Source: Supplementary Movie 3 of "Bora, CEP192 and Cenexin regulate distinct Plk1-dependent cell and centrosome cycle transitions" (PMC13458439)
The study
The authors work with human hTERT-RPE1 cells and ask how three Plk1 co-activators (cytoplasmic Bora, and the centrosomal proteins Cep192 and Cenexin) relate to Plk1 at different places and cell-cycle stages. They deplete the proteins by siRNA and use live imaging, activity sensors and fixed-cell staining.

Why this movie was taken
It is one of a set of FRAP (fluorescence recovery after photobleaching) recordings comparing control and depleted cells. Here the cell was treated with Cenexin siRNA. Green is Plk1 tagged with EGFP at its endogenous locus. Cells were chosen as G2 by the presence of two separate centrosomal foci. A square of about 2 × 2 µm around the centrosomes was bleached at full 488 nm laser power; images before and after bleaching were taken at 1% power on a point-scanning confocal. The bleached square is not known to be marked in the movie. Single panel, one image every 5 s; the clock (min:s) runs from 00:00 to 03:10. Scale bar 5 µm.

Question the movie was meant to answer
After bleaching in a Cenexin-depleted cell, what happens to the centrosomal Plk1-EGFP signal over about 3 min, how fast and to what extent?

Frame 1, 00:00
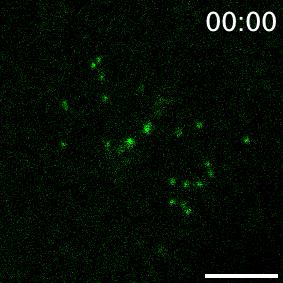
Plk1 is the mitotic kinase that, in G2, helps centrosomes mature and separate and drives the cell toward mitosis. Its polo-box domain docks on phosphorylated scaffold proteins, while Bora (with Aurora A) is known from other work to promote its activation in the cytoplasm. At the centrosome, Cep192 in the pericentriolar material and Cenexin on the mother centriole's appendages are candidate partners. This cell was treated to deplete Cenexin, so the bleach will test how readily the remaining centrosomal Plk1 exchanges with unbleached kinase from the cytoplasm. Fast, full return would mean brief binding; a persistent deficit would suggest a stably held fraction, or a pool too small to replace what was bleached.

Endogenous Plk1-EGFP is still concentrated at two neighbouring foci, the brightest in the field and about 1.5 µm apart. These are most likely the duplicated centrosomes, close together as expected before they separate, and apparently not yet bleached. So Plk1 recruitment is not abolished here, although one cell without its control cannot show whether it is reduced. Fainter, diffuse Plk1 flanks the pair on both sides. The fifteen or more dimmer puncta around them, several in close pairs, are probably Plk1 on kinetochores, a known G2 site (PMC4462105), though no marker confirms this. They surround the centrosomes in this view, so the centrosomes may lie just above or below the nucleus. Soluble Plk1 is dim at any one point but spread across the cell.

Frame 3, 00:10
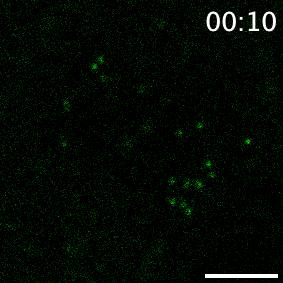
Between 00:05 and 00:10 the bleach destroyed about 85% of the EGFP signal on centrosomal Plk1. This drop is photochemical: the kinase has presumably stayed docked but dark, so signal can return only as dark molecules leave and fluorescent Plk1 takes their place. Both centrosomes were still bright at 00:05 and are now faint smudges near their old positions. The distant, probably kinetochore, puncta keep their places, which argues against a large focus shift, but as a group they are about a quarter dimmer.

The faint remainder at the centrosomes could be Plk1 that escaped bleaching or replacement that began within seconds; one post-bleach frame cannot separate these. It sets the baseline for recovery.

The loss reaches well beyond the nominal 2 µm square. Two puncta 2–3.5 µm away vanish, as does nearly all the haze beside the centrosomes. Diffuse Plk1 falls by more than half within 3 µm and by about a fifth even 6–8 µm away. Either the light spread widely, or mobile Plk1 passed through the beam during the bleach and left dark; probably both. Part of the cell's exchangeable Plk1 has therefore been spent, so the centrosomes need not regain their starting signal even if all their Plk1 turns over.

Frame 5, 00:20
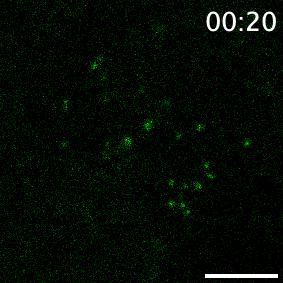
Fluorescent Plk1 is already reloading onto both centrosomes, so dark kinase is leaving its docking sites and unbleached kinase is taking its place within seconds. The centrosomes average about half their starting signal by 00:15 and just over 60% by 00:20, when they match or exceed the brightest distant puncta.

Both centrosomes refill together, which suggests that they draw on the same mobile pool and have similar exchange rates. That pool is probably soluble Plk1: the diffuse signal around them, more than halved by the bleach, refills over the same 10 s. Refilling by diffusion and binding therefore overlap, so the rate is not purely that of unbinding. The haze beside the centrosomes is returning too. The distant puncta stay at the lower level they reached at 00:10, which argues against refocusing as the cause, although some EGFP leaving a reversible dark state could add to the early rise.

The centrosomes also move apart, from about 1.5 µm before the bleach to 1.8 µm now. Such a small change may be a projected tilt rather than true separation.

Rapid docking evidently continues after Cenexin siRNA, perhaps on Cep192-containing pericentriolar material, but depletion efficiency and the control rate are not shown here.

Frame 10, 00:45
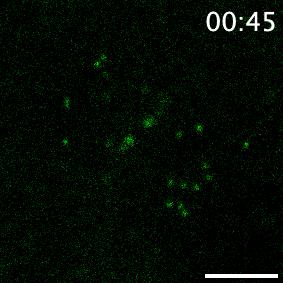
Plk1 exchange at both centrosomes has passed its fastest phase: most of the return came by 00:20, and fluorescent kinase has since accumulated only slowly. The two foci fluctuate from frame to frame, but together they rise from just over 60% to about 70% of their starting signal. This slowing is expected as short-lived docking sites approach their new balance. The remaining gain may come from Plk1 that unbinds more slowly, or from a local soluble pool still being replenished after the bleach. No plateau can be called yet.

The diffuse Plk1 that flanked the centrosomes before the bleach is back on both sides, including an extension along one of them, so these sites also exchange quickly. They may be pericentriolar material, satellites or nuclear sites slightly out of focus. The two erased puncta return in place as dim spots, reaching roughly half their old signal by 00:30–00:45. If they are kinetochores, Plk1 exchanges there too, apparently more slowly than at centrosomes.

The centrosomes stay about 1.8 µm apart while the line joining them turns by about 9°. The distant puncta turn about 1.5° together in the opposite sense, and show no further collective loss, so imaging itself is bleaching little Plk1-EGFP.

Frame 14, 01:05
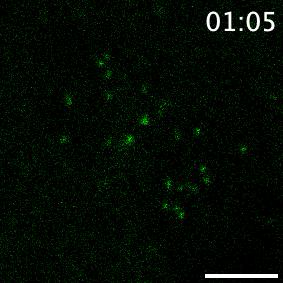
Plk1 exchange at both centrosomes now looks close to balance, with fluorescent kinase docking about as fast as it leaves. Both foci stay the brightest sites through 01:05, at about 70–75% of their starting signal, but show no sustained gain. One brightens at 00:50, then falls back within the flicker. Dark Plk1 that unbinds very slowly may remain, but so may a soluble pool diluted with bleached molecules; more frames are needed to call a plateau. The two puncta erased by the bleach stay visible at about half strength, still in register with the other puncta, so they look like the same sites partly refilled.

The distant puncta are not stationary: over 20 s they turn together by about 2°, the outer ones moving roughly 0.3 µm along a shared arc. This favours Plk1 sites carried by one body, consistent with kinetochores in a slowly rotating nucleus, although whole-cell rotation is possible. One centrosome shifts about 0.2 µm against that turn while the other barely moves, continuing the opposite turn of their axis and perhaps reflecting separate microtubule forces. Their spacing narrows from about 1.8 to 1.65 µm, so the earlier widening is reversing and no separation follows.

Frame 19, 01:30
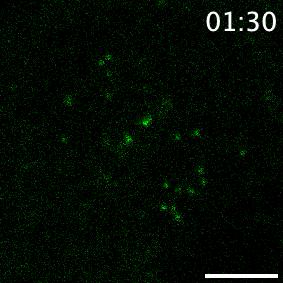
Plk1 exchange at both centrosomes stays close to balance, with fluorescent kinase apparently docking about as fast as it leaves. The two foci remain the brightest sites, but they alternately blur and sharpen from one time point to the next without sustained gain. Neither gains steadily, so their compact look at 01:30 is not further recovery. About 45 s without a clear rise strengthens the case for a plateau, near three quarters of the starting signal, after a fast early phase. The shortfall does not by itself mean slow unbinding: the distant puncta have also kept only about three quarters of their pre-bleach signal, as expected if bleaching reduced the fluorescent Plk1 available to the whole cell.

The distant puncta keep turning together in the same sense, by little more than 1°, with the farthest moving about 0.2–0.3 µm. This again supports sites carried by one body, probably the nucleus. The line joining the centrosomes now swings back by about 5° in that same sense, after some 14° the opposite way between 00:20 and 01:05. That earlier swing lasted too long to be frame-to-frame jitter, though its cause is not visible. Their spacing stays near 1.7 µm, with no sign of separation.

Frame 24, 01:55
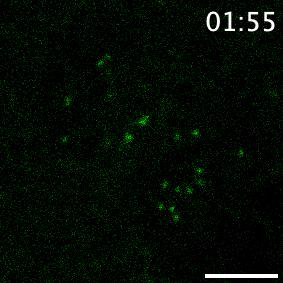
Plk1 at both centrosomes remains close to exchange balance, with docking of fluorescent kinase roughly matching its loss. The two foci are still the brightest sites but gain nothing sustained over this 25 s. One broadens at 01:35 and tightens again, and the other looks elongated at 01:55; such brief changes fit noise or small movements through the focal plane better than new recruitment. With about 70 s now lacking a clear rise, a plateau at roughly 70–75% of the pre-bleach level is more convincing. The missing quarter could be Plk1 held at slow-release sites, but bleached molecules circulating among the fluorescent ones could explain it equally well.

The distant puncta have almost stopped their shared rotation: most move about 0.1 µm or less and keep their arrangement, so the body carrying them, probably the nucleus, turns intermittently. They stay near their lowered post-bleach level with no clear further fading, so imaging loss is unlikely to be hiding a large centrosomal gain. The centrosomes lie about 1.5–1.7 µm apart, with no separation.

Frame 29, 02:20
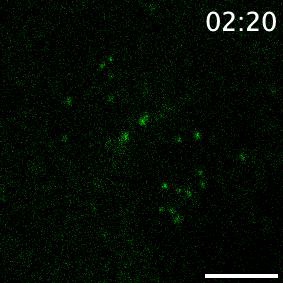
Plk1 at both centrosomes stays near exchange balance: the two foci remain the brightest sites and gain nothing sustained, extending the apparent plateau to about 95 s. A slow, stably held fraction is still possible, but a soluble pool partly darkened by the bleach would leave the same shortfall.

Faint, diffuse Plk1 persists about 1 µm from one centrosome, and a weaker patch lies about 2 µm beyond the other. Both were there before the bleach, were erased with the centrosomes and were back within about 15 s, so their presence now is not late recovery. The weaker patch roughly follows the turning puncta rather than its neighbouring centrosome, so it may be nuclear sites slightly out of focus. The other could be pericentriolar material or satellites; without a marker, these cannot be told apart.

The distant puncta resume a slow shared turn of just under 1° plus a slight drift, moving up to about 0.3 µm while keeping their arrangement, as expected for sites on one body, probably the nucleus. Centrosome spacing, about 1.5 µm, has returned to its starting value, so separation has not begun.

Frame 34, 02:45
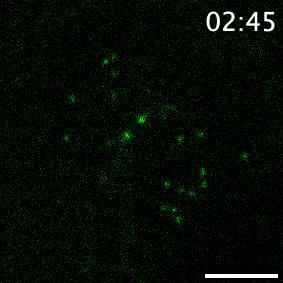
Plk1 exchange at both centrosomes is still close to balance. The two foci remain the brightest sites, and from 02:35 to 02:45 they look rounder and perhaps slightly brighter. That would fit a few slow-release molecules still turning over, but the change is small enough to be noise or better focus, so I would not yet call it a second recovery phase.

The weak Plk1 patch about 2 µm beyond one centrosome is still visible, as is the haze beside the other. Neither is still filling: both have stayed roughly steady, within the noise, since their early return. The erased punctum about 3.4 µm away, which had returned to about half strength, is now a much fainter spot. Because other puncta on that side have also dimmed, a slight tilt or focus change is a likelier reason than Plk1 unloading there.

The distant puncta drift together by about 0.15–0.2 µm with only a slight further turn, about 0.5°. The centrosome pair does not follow the drift: one moves toward the other, narrowing their spacing to about 1.4 µm by 02:40. This suggests loose mechanical coupling to the probable nucleus, and still no separation.

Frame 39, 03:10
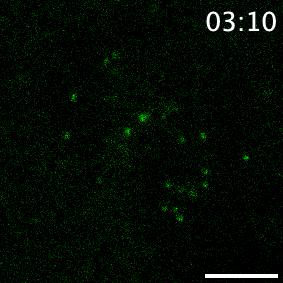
Plk1 at both centrosomes ends the recording near exchange balance. The slight brightening before 02:45 did not continue: both foci stay bright through 03:05, then one looks smaller at 03:10, within the usual flicker. This weakens the idea of a second recovery phase.

Most of the recovery came within about 10–15 s of the bleach (half-time about 5 s), followed by a small, slower gain and roughly 140 s with no sustained rise, at about three quarters of the starting signal. Much of the centrosomal Plk1 therefore exchanges rapidly after Cenexin siRNA, probably with the soluble pool. The distant puncta also end at about 65–75% of their pre-bleach signal, nearly all of that loss dating from the bleach. Fluorescent Plk1 lost from the whole cell could thus account for most of the centrosomal shortfall, and a stably held fraction is not needed, though not excluded. Whether Cenexin loss alters exchange needs controls and many cells; these frames do not report kinase activity.

The haze beside each centrosome persists at about its early post-bleach strength. The distant puncta barely turn, by less than 0.5°, and drift about 0.1 µm. Centrosome spacing ends near 1.4–1.5 µm, as it began, so lasting separation never begins.

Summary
Plk1 docks on centrosomal scaffolds through its polo-box domain, and its standing level there reflects a balance between binding and release. In this Cenexin siRNA-treated G2 cell, Plk1-EGFP still concentrated at both centrosomes before bleaching (00:00–00:05), so recruitment was not abolished. The bleach darkened about 85% of that pool by 00:10. It also dimmed diffuse Plk1 across much of the cell and lowered the distant puncta by about a quarter, so part of the exchangeable kinase was lost too. Fluorescent kinase was already reloading at 00:15, and by 00:20 both centrosomes were back to just over 60%, presumably as dark Plk1 left and soluble Plk1 replaced it. A smaller gain followed to about 00:45, then roughly 140 s passed near 74% without a sustained rise, as expected near exchange balance. The two centrosomes recovered in parallel, probably from one shared mobile pool. Their spacing widened from about 1.5 to 1.8 µm by 00:25 and narrowed again to 1.4–1.5 µm, so lasting separation did not start. The dimmer puncta, probably nuclear kinetochores, kept their arrangement while turning about 8° together, mostly before 01:20. They faded little after the initial drop.

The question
The movie answers this for one cell. Centrosomal Plk1 recovers with a half-time of about 5 s, which 5 s sampling resolves poorly, and levels off at about three quarters of its starting signal (compare 00:00 with 00:20, 01:30, 02:20 and 03:10). Because the distant puncta also keep only about 65–75%, the shortfall could be mostly fluorophore destroyed by the bleach rather than slowly released Plk1, so 74% is not a mobile fraction. Single example recordings from the same paper give about 4 s and 95% for control siRNA, and about 6 s and 72% for Cep192 siRNA, measured in the same way. The Cenexin cell is therefore about as fast as the control cell. Its lower plateau could be a real effect, since the control cell also lost diffuse and punctate signal yet refilled further, or it could be cell-to-cell and bleach differences. Deciding needs pool-normalised curves, many cells and proof of depletion.

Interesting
1. The centrosomes do not follow the puncta. The puncta turn about 8° almost rigidly, while the centrosomes shift 0.7–1.1 µm relative to them and their axis turns a similar amount the opposite way, with most of that swing between 00:20 and 01:05. This suggests loose nucleus–centrosome coupling; in RPE-1 cells the LINC complex helps load the nuclear-envelope dynein that tethers centrosomes (PMC10791920). Confidence is moderate, because focus and projection could contribute. Tests: 3D imaging with DNA and centriole markers, with dynein or LINC-complex disruption, in control and depleted cells.

2. Two puncta erased near the centrosomes return in place, to roughly half their signal by 00:30–00:45, when the centrosomes are already near plateau. Plk1 may exchange at kinetochores, but more slowly than at centrosomes, or from a nuclear pool that the bleach drained. Confidence is low, because the spots are faint and dim again late, perhaps from focus. The haze beside the centrosomes was there before the bleach and came back quickly. Tests: CENP and PCM1 markers, and FRAP of single kinetochores.

3. Both centrosomes refill similarly, although Cenexin normally marks only the mother centriole's appendages. Cenexin-independent sites, perhaps Cep192-dependent, may dominate exchange. Confidence is low to moderate. Tests: identify the older centrosome and compare it in controls, Cep192-depleted and doubly depleted cells.

